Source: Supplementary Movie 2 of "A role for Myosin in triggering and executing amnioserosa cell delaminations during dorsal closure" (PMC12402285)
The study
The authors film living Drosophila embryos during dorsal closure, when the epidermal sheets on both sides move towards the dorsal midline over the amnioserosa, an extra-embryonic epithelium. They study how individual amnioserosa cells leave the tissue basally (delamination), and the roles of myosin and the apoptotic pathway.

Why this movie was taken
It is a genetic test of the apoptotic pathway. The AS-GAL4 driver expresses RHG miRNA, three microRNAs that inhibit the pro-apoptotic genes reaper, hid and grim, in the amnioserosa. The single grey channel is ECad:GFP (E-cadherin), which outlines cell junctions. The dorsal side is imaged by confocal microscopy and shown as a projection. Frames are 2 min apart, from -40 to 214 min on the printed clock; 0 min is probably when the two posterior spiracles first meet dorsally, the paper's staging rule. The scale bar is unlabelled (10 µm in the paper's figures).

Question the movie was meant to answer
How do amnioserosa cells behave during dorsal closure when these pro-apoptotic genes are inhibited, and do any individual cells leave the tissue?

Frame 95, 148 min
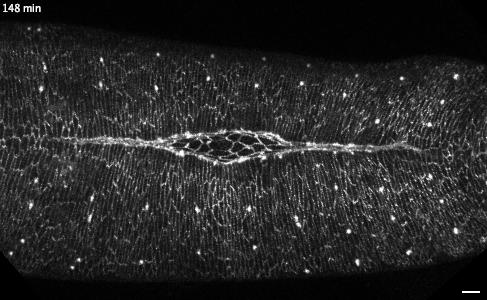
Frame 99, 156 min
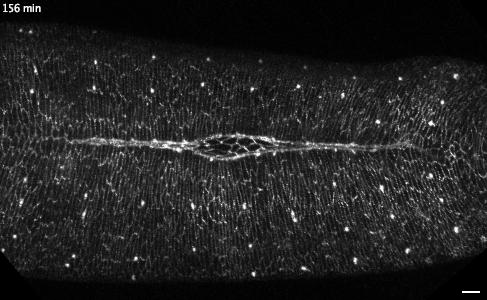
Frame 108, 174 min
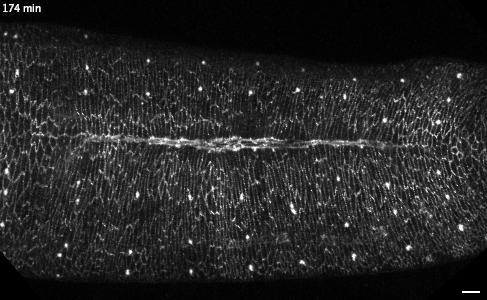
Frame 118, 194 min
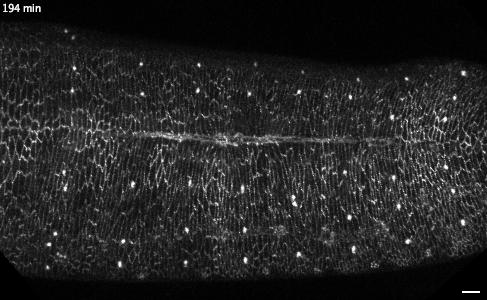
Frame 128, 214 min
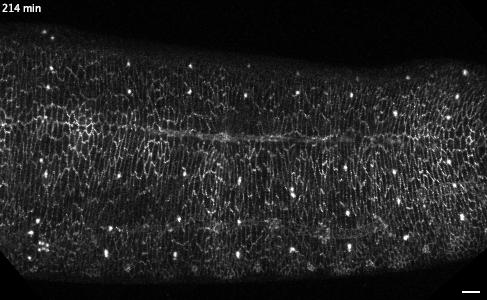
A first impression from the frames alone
Seam E-cadherin persists in two separate deposits, apparently where groups of amnioserosa cells were enclosed. Frames show the late seam is not uniformly bright. A thick stretch in the anterior-middle seam and another at the final remnant are separated by a thinner, weaker stretch from about 170 to 198 min, and the last knot at 214 min lies near the final remnant. The anterior-middle deposit lies near where a pocket of cells was cut off at 152-156 min, and the weak stretch near where the margins met ahead of it. Inference: some of the surplus seam signal may be E-cadherin in buried amnioserosa remnants, so the fading would partly report clearance of those cells and not only epidermal junction maturation. Seam age alone predicts a smooth gradient, not two patches.

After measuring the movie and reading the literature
Healed fly-embryo seam loses its glue unevenly
In one fly embryo the adhesion protein along the healed join fades in patches and not in order of when each stretch closed; steady unevenness also occurs in a control and two other embryos, and the movies cannot tell whether buried temporary tissue or the skin itself holds the brighter signal.

The decisive test, cross-sections or a label confined to one tissue, cannot be run on these projections of 20-30 sections. What follows is therefore a description of one embryo with an unresolved source.

At the end of dorsal closure the two epidermal margins meet and the amnioserosa disappears beneath them. The first reader saw that E-cadherin along the late join is not uniform and proposed that brighter stretches mark buried groups of amnioserosa cells.

The unevenness is real. With flanking epidermis subtracted, the anterior-middle stretch and the final remnant read 41 and 43 grey levels in frames 113-122, and the stretch between them 13.5. The difference is present in 21 of 21 frames, survives three window widths and is absent along five of five parallel epidermal lines. Two deposits is too simple: the remnant is double, a weaker gap lies behind it, then another patch.

Age alone fails here: at 2 of 2 gaps the seam is dimmer than an older neighbouring patch. At frame 106 the first gap was nearly as bright as the anterior patch, then fell to 11 within 16 minutes while the patch fell to 43. Nearby margins may inflate the early value. The pattern thus seems to arise by unequal loss after contact.

For the proposed source, a pocket of cells is pinched off at frames 97-99 under the future anterior patch, and E-cadherin inside the opening correlates with the late profile (r 0.29-0.52), whereas leading-edge brightness does not (-0.03, 0.19). These values rest on about five patches and have no significance test. Against it, the one movie that labels buried amnioserosa throughout shows a continuous strip under almost the whole seam, and the posterior patch lies where I saw no pocket. Stable unevenness occurs in 3 of 3 measurable other movies, control included, though the control is much smoother (SD 0.14-0.19 against about 0.5). Blocked apoptosis is not required for unevenness; whether it strengthens it is untested.

A segmental rival fits this embryo (post hoc p 0.03) but not three others, and not its own early and late windows. In Movie 14, with endocytosis blocked in alternate stripes, seam signal follows the stripes (r 0.52-0.58), in one embryo and without naming the tissue.

The source paper, in the text searched and Figs 1 and 6, does not discuss the seam. The nearest paper, PMC6469929, measured E-cadherin at fusing interfaces. What remains new is a modest detail: patchy, age-discordant loss in one embryo.

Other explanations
1. Segmental patterning of the epidermal margin (0.2). FOR: main movie best frequency 1.00 per segment relative to segmental epidermal spots, maxima midway between spots, amplitude 0.42, surrogate p 0.03, chosen after seeing the data. AGAINST: 3 of 3 other embryos give only 0.05, 0.03, 0.14, and within the main movie the best frequency moves to 0.50 early and 0.65 late. Not established. 2. Seam age alone: contradicted at 2 of 2 gaps here. 3. Bright knots already on the leading edge: two knots at x~179 and 186 can be followed by eye into the anterior patch, but edge intensity does not predict the profile. Minor contributor possible. 4. Shading or tilt: unlikely; depth of the seam itself is untestable in a projection. 5. Blocked apoptosis slowing clearance: untested. The control is uneven too but far less so (SD 0.14-0.19 v about 0.5), with one embryo each and inverted, differently scaled display, so an effect on strength is not excluded. Control seam also stays bright to its last frame, 188 min. 6. Endocytic clearance: in Movie 14 (Rab5DN in alternate stripes) seam signal correlates with stripe label, r 0.58 near and 0.52 far; one embryo, few stripes, driver in both tissues.

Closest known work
Nearest: PMC6469929 (opened in part) quantifies ECadh GFP at fusing dorsal-most epidermal interfaces before, during and after fusion, with remodelling of contacts and segment-matched fronts. Same seam and marker; the passages read do not describe patches along the seam or a buried-amnioserosa share. PMC12402285 (source, opened): buried amnioserosa, seam not analysed in passages read. PMC3208594 (opened in part): E-cadherin accessibility differs between amnioserosa, dorsal-most cells and lateral epidermis; not the mature seam. PMC6291457 (abstract only): amnioserosa junction length depends on endocytosis. PMC5851697 (abstract only): microtubule-based seaming. What is left as new: only the age-discordant, patchy loss after closure, in one embryo.

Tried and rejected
Segmental origin: present in this embryo (post hoc), absent in 3 of 3 others. Leading-edge pre-pattern: r -0.03 and 0.19. Coupling to flanking epidermal brightness: -0.29 to 0.24. Discrete amnioserosa groups in Movie 15: a continuous strip instead. Literature searches for persisting amnioserosa or seam E-cadherin patches found none among open abstracts. An earlier version of this report was returned for checking; no new measurement was added.

